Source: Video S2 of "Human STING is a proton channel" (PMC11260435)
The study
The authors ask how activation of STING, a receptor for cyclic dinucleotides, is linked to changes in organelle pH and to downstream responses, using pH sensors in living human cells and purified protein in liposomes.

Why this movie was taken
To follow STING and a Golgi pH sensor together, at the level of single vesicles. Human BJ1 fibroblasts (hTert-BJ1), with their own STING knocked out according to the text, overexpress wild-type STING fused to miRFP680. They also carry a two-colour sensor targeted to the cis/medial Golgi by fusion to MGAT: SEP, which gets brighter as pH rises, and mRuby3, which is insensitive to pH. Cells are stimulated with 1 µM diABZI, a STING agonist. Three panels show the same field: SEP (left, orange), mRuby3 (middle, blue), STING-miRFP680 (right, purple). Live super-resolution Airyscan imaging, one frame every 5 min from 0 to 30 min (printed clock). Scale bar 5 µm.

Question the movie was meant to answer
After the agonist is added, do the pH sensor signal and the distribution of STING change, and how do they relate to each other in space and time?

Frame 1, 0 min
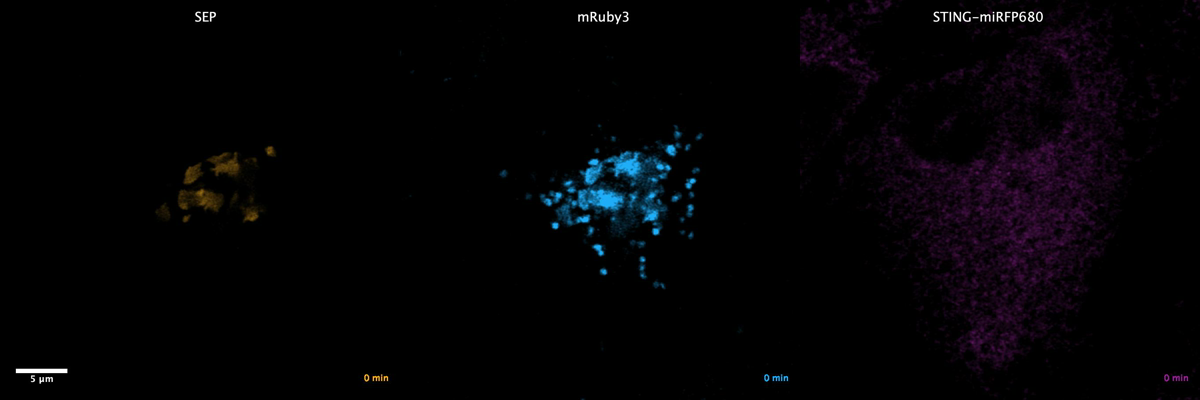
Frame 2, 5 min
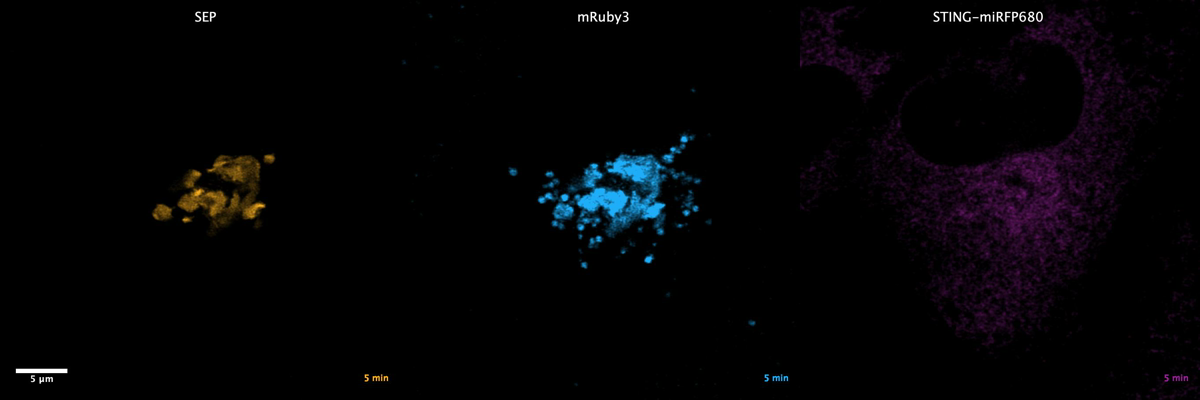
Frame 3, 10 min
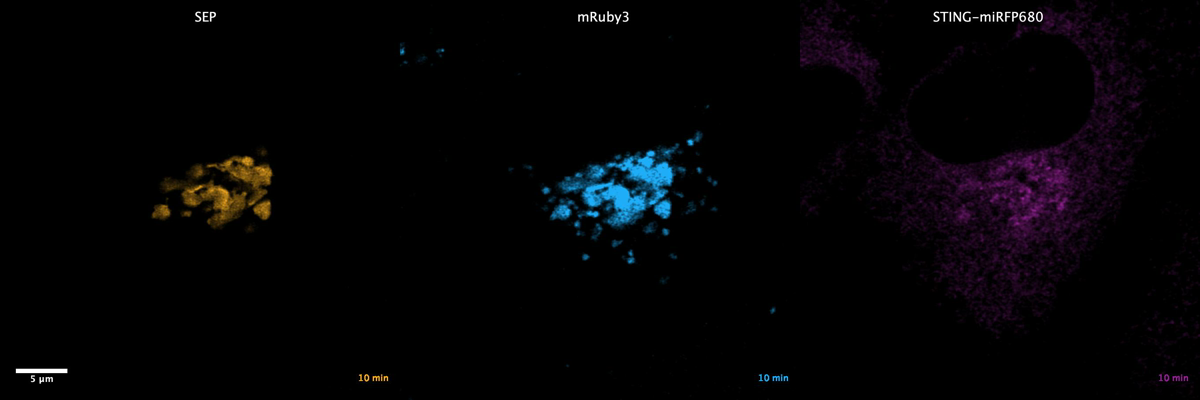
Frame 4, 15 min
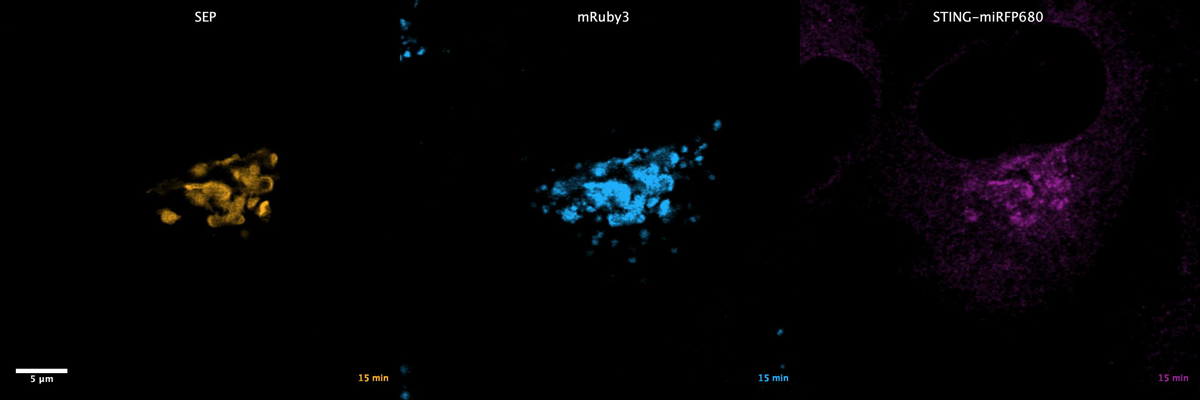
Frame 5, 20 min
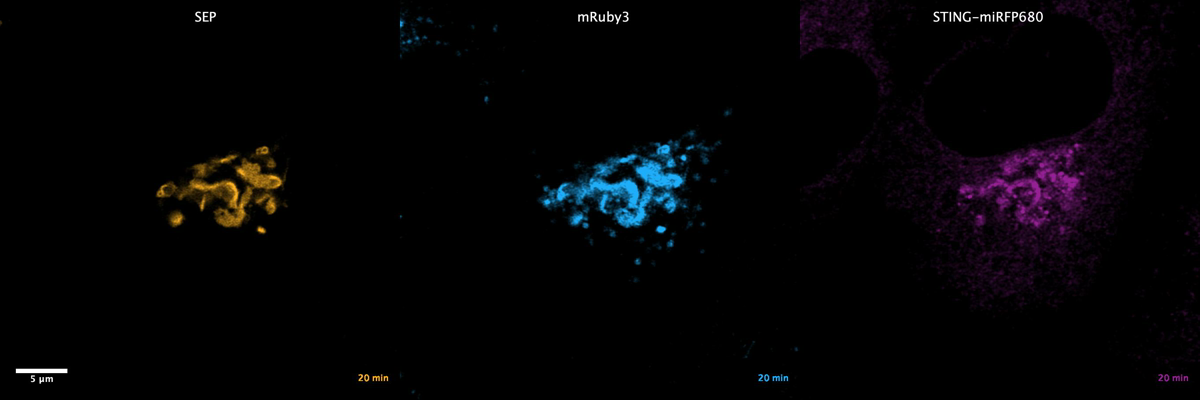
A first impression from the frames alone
Golgi SEP makes its largest rise before STING is visibly concentrated there. The frames show SEP rising most between 0 and 5 min, while STING beside the nucleus is still a vague haze. STING patches become clear only at 10-15 min. The notes measured a SEP gain at matched, unsaturated mRuby3 by 5 min, with only about a quarter of the final STING excess present. If SEP reports luminal pH, a small amount of active STING may be enough to leak protons, or an early effect on V-ATPase pumping or counter-ion flow may come before bulk STING arrival. Another possibility is that a little STING already sits in the Golgi at rest and opens on ligand binding. The early focus shift, visible as the sharpening nuclear outline, is a serious alternative for part of the step.

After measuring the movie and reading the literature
STING builds up as Golgi pH signal rises
In this one cell the Golgi pH sensor takes its largest step in the first five minutes, but STING has already begun to build up in the same Golgi objects by then, so this movie cannot show which of the two comes first.

After a STING agonist, STING leaves the endoplasmic reticulum for the Golgi, and the Golgi lumen becomes less acidic. The first reader saw the pH sensor brighten most between 0 and 5 min while STING was still a haze, and asked whether pH changes before bulk STING arrives.

The tests that would decide this are missing: there is one cell, one interval, no frames before agonist and no DMSO series on this microscope. What can be measured is the following.

The SEP step is there. At equal, unsaturated mRuby3, SEP rises from 31 to 51 grey levels, the largest step in 4 of 4 mask settings, though the last step (78 to 96) is nearly as large.

The haze is not an absence of STING. In the Golgi masks STING goes from 1.3-1.5 to 1.9-2.2 times its surroundings by 5 min, in 4 of 4 settings, and this is also STING's largest step in 3 of 4. SEP is numerically ahead by 0.06-0.10 of its total rise, with intervals including zero in 3 of 4. Starting from frame 2 there is no lead at 10-15 min. The lead therefore rests on frame 1, where STING signal covers the nucleus and all three channels match the next frame worst, which means another focal plane.

That does not make the lead an artefact. Simulated blur raises matched SEP slightly instead of lowering it, and restoring a black level changes nothing. A slope-based estimate shows a larger SEP lead, though with an unstable intercept. Sampling a different Golgi depth remains untested.

The paper already plots the joint rise. In five cells STING in SEP-high vesicles goes from about 1.0 to 1.6 by 5 min (Fig. 2D), and the STING-SEP/mRuby3 correlation climbs (Fig. S2F); my pixelwise correlation did not climb. Since those vesicles are picked for high SEP, the plot cannot give the order either. Populations, including knockout cells re-expressing STING, rise mainly between 10 and 20 min (Figs 2B, 3D; S1), so the fast step should not be generalised.

Best reading, about 65%: STING begins to reach the Golgi within 5 min in this cell and the pH signal goes with it, with no resolvable order. A true lead of SEP is left at about 20-22%; mechanism is untested. The nearest other paper, PMC10897221, puts deacidification after trafficking, at 60-120 min, in a later compartment. The next step is to reanalyse the deposited stacks of all five cells at matched focus.

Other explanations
1. A small amount of early active STING leaks protons efficiently, so pH runs ahead of STING amount (about 22%). For: numeric lead in 4 of 4 masks; slope estimate; artefact simulations negative. Against: 3 of 4 intervals include 0; lead vanishes without frame 1; SEP keeps rising to 30 min; the calibration is flat below pH 6.5, which would delay the SEP signal.
2. STING resident in the Golgi opens on ligand (about 6%). For: 1.3-1.5-fold enrichment and r = 0.51 with SEP/mRuby3 at 0 min. Against: ER density or bleed-through would give the same; untested.
3. A different Golgi depth with different pH is sampled in frame 1, making most of the SEP step (about 4%). For: focal change; simple blur does not test this. Against: the paper's five cells also change by 5 min.
4. Agonist effect independent of STING, or through V-ATPase or counter-ions, before arrival (about 3%). Against: population SEP changes little at 10 min (Figs 2B, 3D), while BafA1 is already near its plateau then for MGAT.
Co-added C53 does not separate arrival from channel opening: PMC10897221 reports that it blocks ER-to-Golgi traffic.

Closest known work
PMC11260435 (source, opened): same sensor, cells and apparently the same cell; plots the joint rise by 5 min (Fig. 2D, S2F). What is left as new is only the order of onsets, which this movie does not resolve.
PMC10897221 (opened in passages), nearest other paper: STING-dependent vesicle deacidification with lyso-pHluorin; differs in compartment (post-Golgi), sensor and time scale (60-120 min), and places deacidification after trafficking; co-added C53 blocks traffic. It also reports slow diABZI traffic, most STING at the Golgi at 60 min, which goes against fast arrival being general.
PMC10784591 (opened in passages): STING clustering at the trans-Golgi network; no pH data in the passages read.
PMC8126659 (opened; timing words gave no match).
PMC11015003, PMC7716379, PMC9417302, PMC8429400: search openings only.

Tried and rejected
My first draft called the lead mostly an artefact of focus and black clipping. Simulated blur and restored black level do not produce it, so I withdraw that; only the weaker statement stands, that the lead rests on one frame at another depth. Blurring in the plane does not imitate sampling a different Golgi depth, so focus is neither shown nor excluded.
Summed SEP rejected as a measure of timing (more Golgi in view, clipping). The SEP-mRuby3 slope is reported but not relied on: unstable intercept. Pixelwise correlation did not reproduce Fig. S2F. SEP and mRuby3 panels register at zero shift in 6 of 7 frames and one pixel in the other. The neighbouring cell's Golgi enters too late to be a second case. Eight-bit display colours, not raw data, were measured. Searches for pH rise before STING arrival found nothing direct.

